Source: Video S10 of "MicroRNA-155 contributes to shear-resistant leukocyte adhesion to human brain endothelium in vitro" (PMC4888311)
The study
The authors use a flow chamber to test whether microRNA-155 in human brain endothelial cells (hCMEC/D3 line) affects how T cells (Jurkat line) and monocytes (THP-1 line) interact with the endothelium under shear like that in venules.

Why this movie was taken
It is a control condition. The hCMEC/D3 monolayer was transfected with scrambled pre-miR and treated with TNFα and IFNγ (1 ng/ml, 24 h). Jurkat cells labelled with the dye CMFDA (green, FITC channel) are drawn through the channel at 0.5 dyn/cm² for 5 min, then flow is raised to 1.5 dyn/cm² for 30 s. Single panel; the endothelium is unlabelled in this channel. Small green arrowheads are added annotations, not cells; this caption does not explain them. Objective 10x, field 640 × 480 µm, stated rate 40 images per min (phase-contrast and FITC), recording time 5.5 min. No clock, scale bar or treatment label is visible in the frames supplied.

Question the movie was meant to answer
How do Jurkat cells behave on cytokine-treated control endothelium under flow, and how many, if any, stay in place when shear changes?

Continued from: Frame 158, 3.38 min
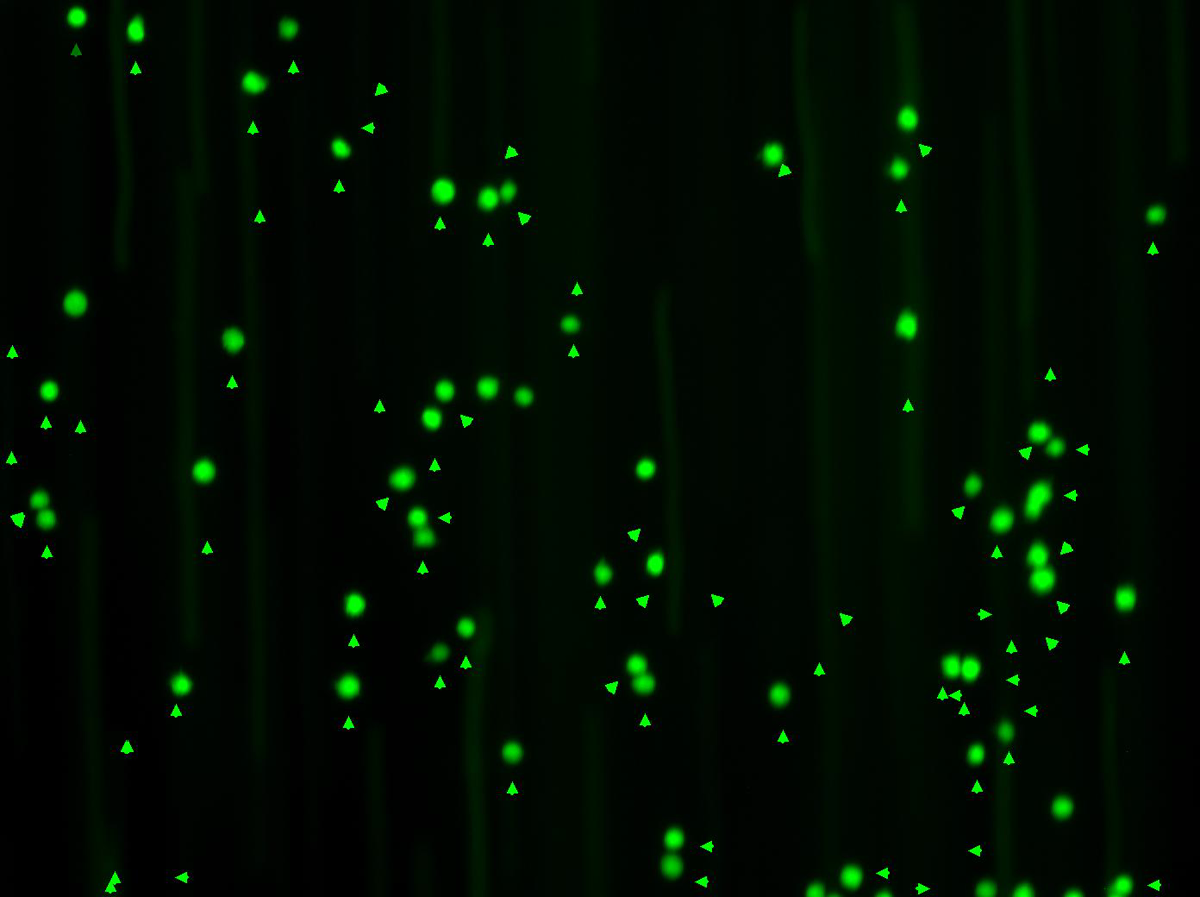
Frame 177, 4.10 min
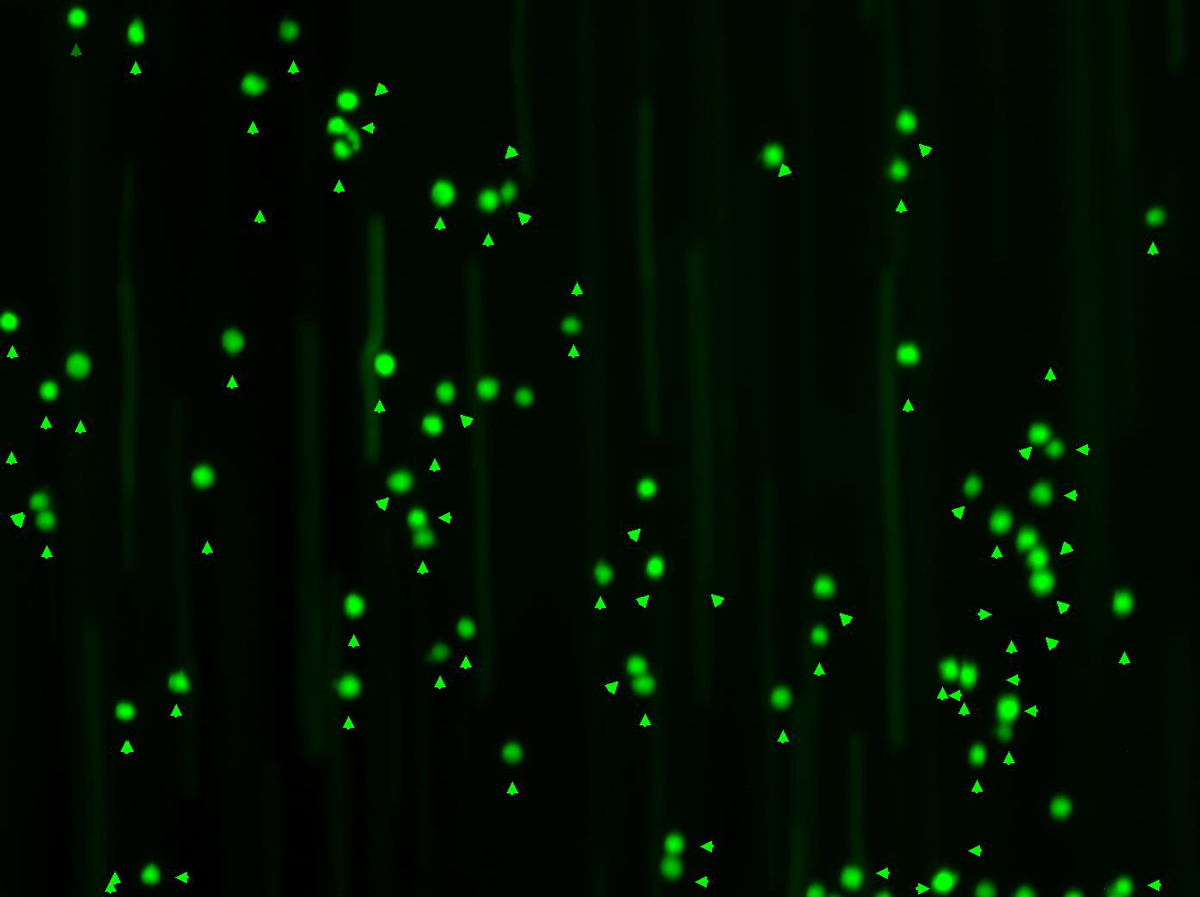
The endothelium continues to gain T cells, and its hold on those already caught is strong: held or creeping cells rise from about sixty-three to seventy-three in 43 s, with no loss I can follow. Capture may be slowing slightly, but the counts are small and bare endothelium remains.

The slipping cells show that weak adhesion can recover. The upper-left cell that had sped up travels about 33 µm, covering roughly 16 µm in the first 13 s but only about 7 µm in the last 14 s, so bond formation is probably catching up with breakage. On the right, one of two touching cells breaks away, slides about 17 µm, mostly early, and lodges against another held cell.

One newcomer stops in the same flow lane where a double image appeared about 2 s earlier, probably the same cell pausing and jumping before arrest. Another T cell is already elongated and two-lobed when it brakes just upstream of a held cell. It then bends around that cell, and a narrow curved part stays in place for 7 s. Two joined cells, or one cell stretched by drag while stuck at one end, could explain this better than spreading, which other cells do not show.

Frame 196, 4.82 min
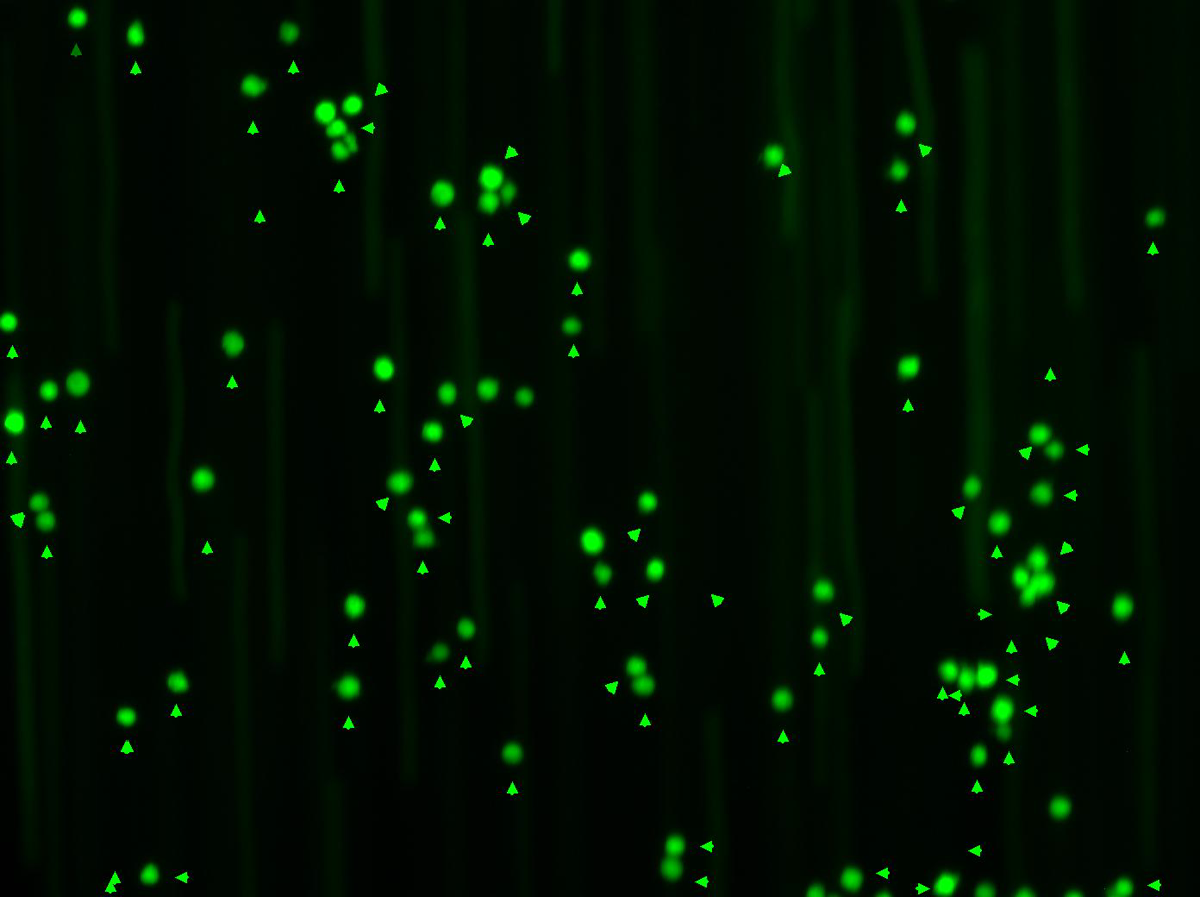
The endothelium is still catching T cells at low shear, but it now also clearly shows contacts that fail to become arrest. About six newcomers bring the held or creeping cells from roughly seventy-three to seventy-nine, with no established cell clearly lost. One bright cell moves about 52 µm in 7 s past a held neighbour and is then gone, and another rests briefly upstream of the upper-left cluster before vanishing. Both probably formed too few bonds to outlast the drag.

Others brake successfully. The left-edge newcomer slides about 20 µm in 7 s, then stays put for 14 s. A central newcomer covers about 44 µm in the last 7 s, so its arrest is unproven. Three older cells slip 7–10 µm, mostly early, then nearly stop, consistent with strengthening adhesion. On the right, one cell slides around held neighbours and lodges beside them.

The curved cell persists, making brief overlap less likely. Newcomers stopping just upstream of previously unoccupied arrowheads support these marking later positions.

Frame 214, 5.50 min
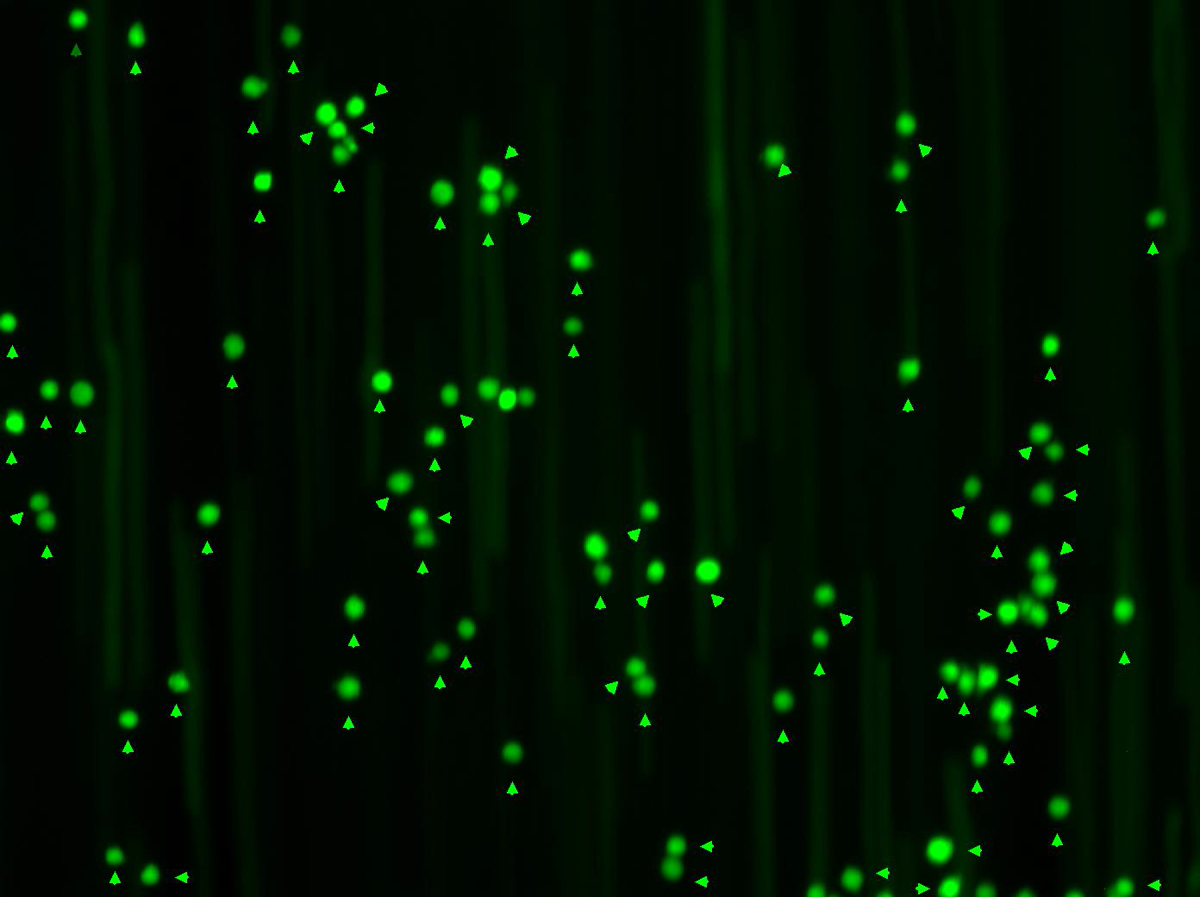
The endothelium keeps its hold on the T cells through this interval, but the flow itself does not show the shear tripling planned for 5.0 min. Passing cells leave beaded trails in three short episodes from about 5.0 min, so flow was probably faltering, perhaps during handling of the pump. Between and after these episodes their streaks are no longer than before. In the study's matching movie on unstimulated endothelium, a similar faltering is followed by streaks that suddenly span the field; that lengthening is absent here. I see no clear loss among the roughly 79 established cells, and seven newcomers bring the total to about 86. Their bonds thus outlast low shear and brief disturbance, while resistance to the full step remains unproven.

Some bonds do yield. The long-held left-hand cell slides about 17 µm within about 2 s during the last beaded episode, so the jolt may have broken its bonds before new ones formed. A recent arrival that had rested against a held cell for about 10 s leaves at the same time, and another touches a held cell and is gone within 5 s, so contact alone does not secure arrest. Two cells in the right-hand cluster shift downstream without leaving. Capture continues: a central newcomer slides about 43 µm in 9 s and then stops, and another wedges between two held neighbours.

Held cells now occupy the last vacant arrowhead sites, so the arrowheads most likely mark cells retained at the end. None shows convincing spreading.

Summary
The cytokine-treated brain endothelium captures passing T cells, slows them and holds nearly all that truly arrest. VLA-4–VCAM-1 and LFA-1–ICAM-1 bonds probably do this, but the movie does not show the molecules. In related work on these two cell lines, blocking VCAM-1 cut the extra Jurkat adhesion caused by inflammatory vesicles, while blocking ICAM-1 alone did not (PMC8472224). At 0.00 min the T cells only streak past. Three are held by 0.53 min, then about 14 at 0.99, 44 at 2.39, 73 at 4.10 and 86 at 5.50 min.

Newcomers often slide tens of micrometres in a few seconds before stopping, as expected if brief bonds give way to firmer adhesion. Some established cells slip downstream and re-anchor, but I saw none of them leave. The cells that do leave had touched the wall or a held cell for only about 2–10 s. Net gain falls from roughly 21 cells per minute between 0.99 and 2.39 min to about 9 per minute between 4.10 and 5.50 min. Almost all held cells remain rounded, with no convincing spreading or crawling.

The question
The movie answers the first half. Jurkat cells accumulate on control endothelium as lasting arrest with some slipping (compare 0.00, 0.99, 2.39 and 4.10 min). In the study's matching movie on unstimulated endothelium only four T cells remain at the end, so the cytokine treatment probably matters, although these are single fields.

It does not clearly answer the second half. About 79 cells were held at 4.82 min; I followed no clear loss among them and counted about 86 at 5.50 min. But the streaks of passing cells, which report flow speed, only falter briefly from about 5.0 min and never lengthen. In the unstimulated Jurkat movie and in a THP-1 control they lengthen abruptly in the last one or two frames. So the file may end before the rise to 1.5 dyn/cm² takes effect, and resistance to it is not shown. What miR-155 does cannot be judged from this control.

The elapsed times are also uncertain. At the stated 40 images per minute the whole file spans about 5.3 min, so the durations given here may be about a third too long and the rates too low; the order and trends stand.

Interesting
1. T cells collect in pairs and clusters, often touching held neighbours (2.39 and 5.50 min). At the end the mean distance to the nearest cell is about 26 µm, against about 33 µm (30–37) for random placement without overlap. Held cells may disturb flow or tether newcomers, or adhesion molecules may be patchy. I am confident of the clustering but unsure of the cause. Stain VCAM-1 and ICAM-1 afterwards, and block L-selectin–PSGL-1, a possible leukocyte–leukocyte tether.

2. Some held cells slip slowly yet stay bound. The upper-left cell moves about 60 µm between 2.39 and 4.10 min, then only about 15 µm by 5.50 min, while a left-hand cell held for minutes jumps about 17 µm when the flow falters near the end. Bonds may turn over until adhesion strengthens; crawling is less likely because the slip follows the flow. I am fairly confident of the motion. Track cells while blocking VLA-4 or LFA-1 separately, and with flow stopped.

3. Net capture slows although most endothelium looks bare. The number of passing streaks per open area does not fall, so a shrinking supply of T cells is less likely, although streaks include cells too high to touch the wall. The best adhesive sites may be filling. I am moderately sure of the decline. Count near-wall cells to obtain capture per passing cell, and repeat with fresh cells at constant shear.

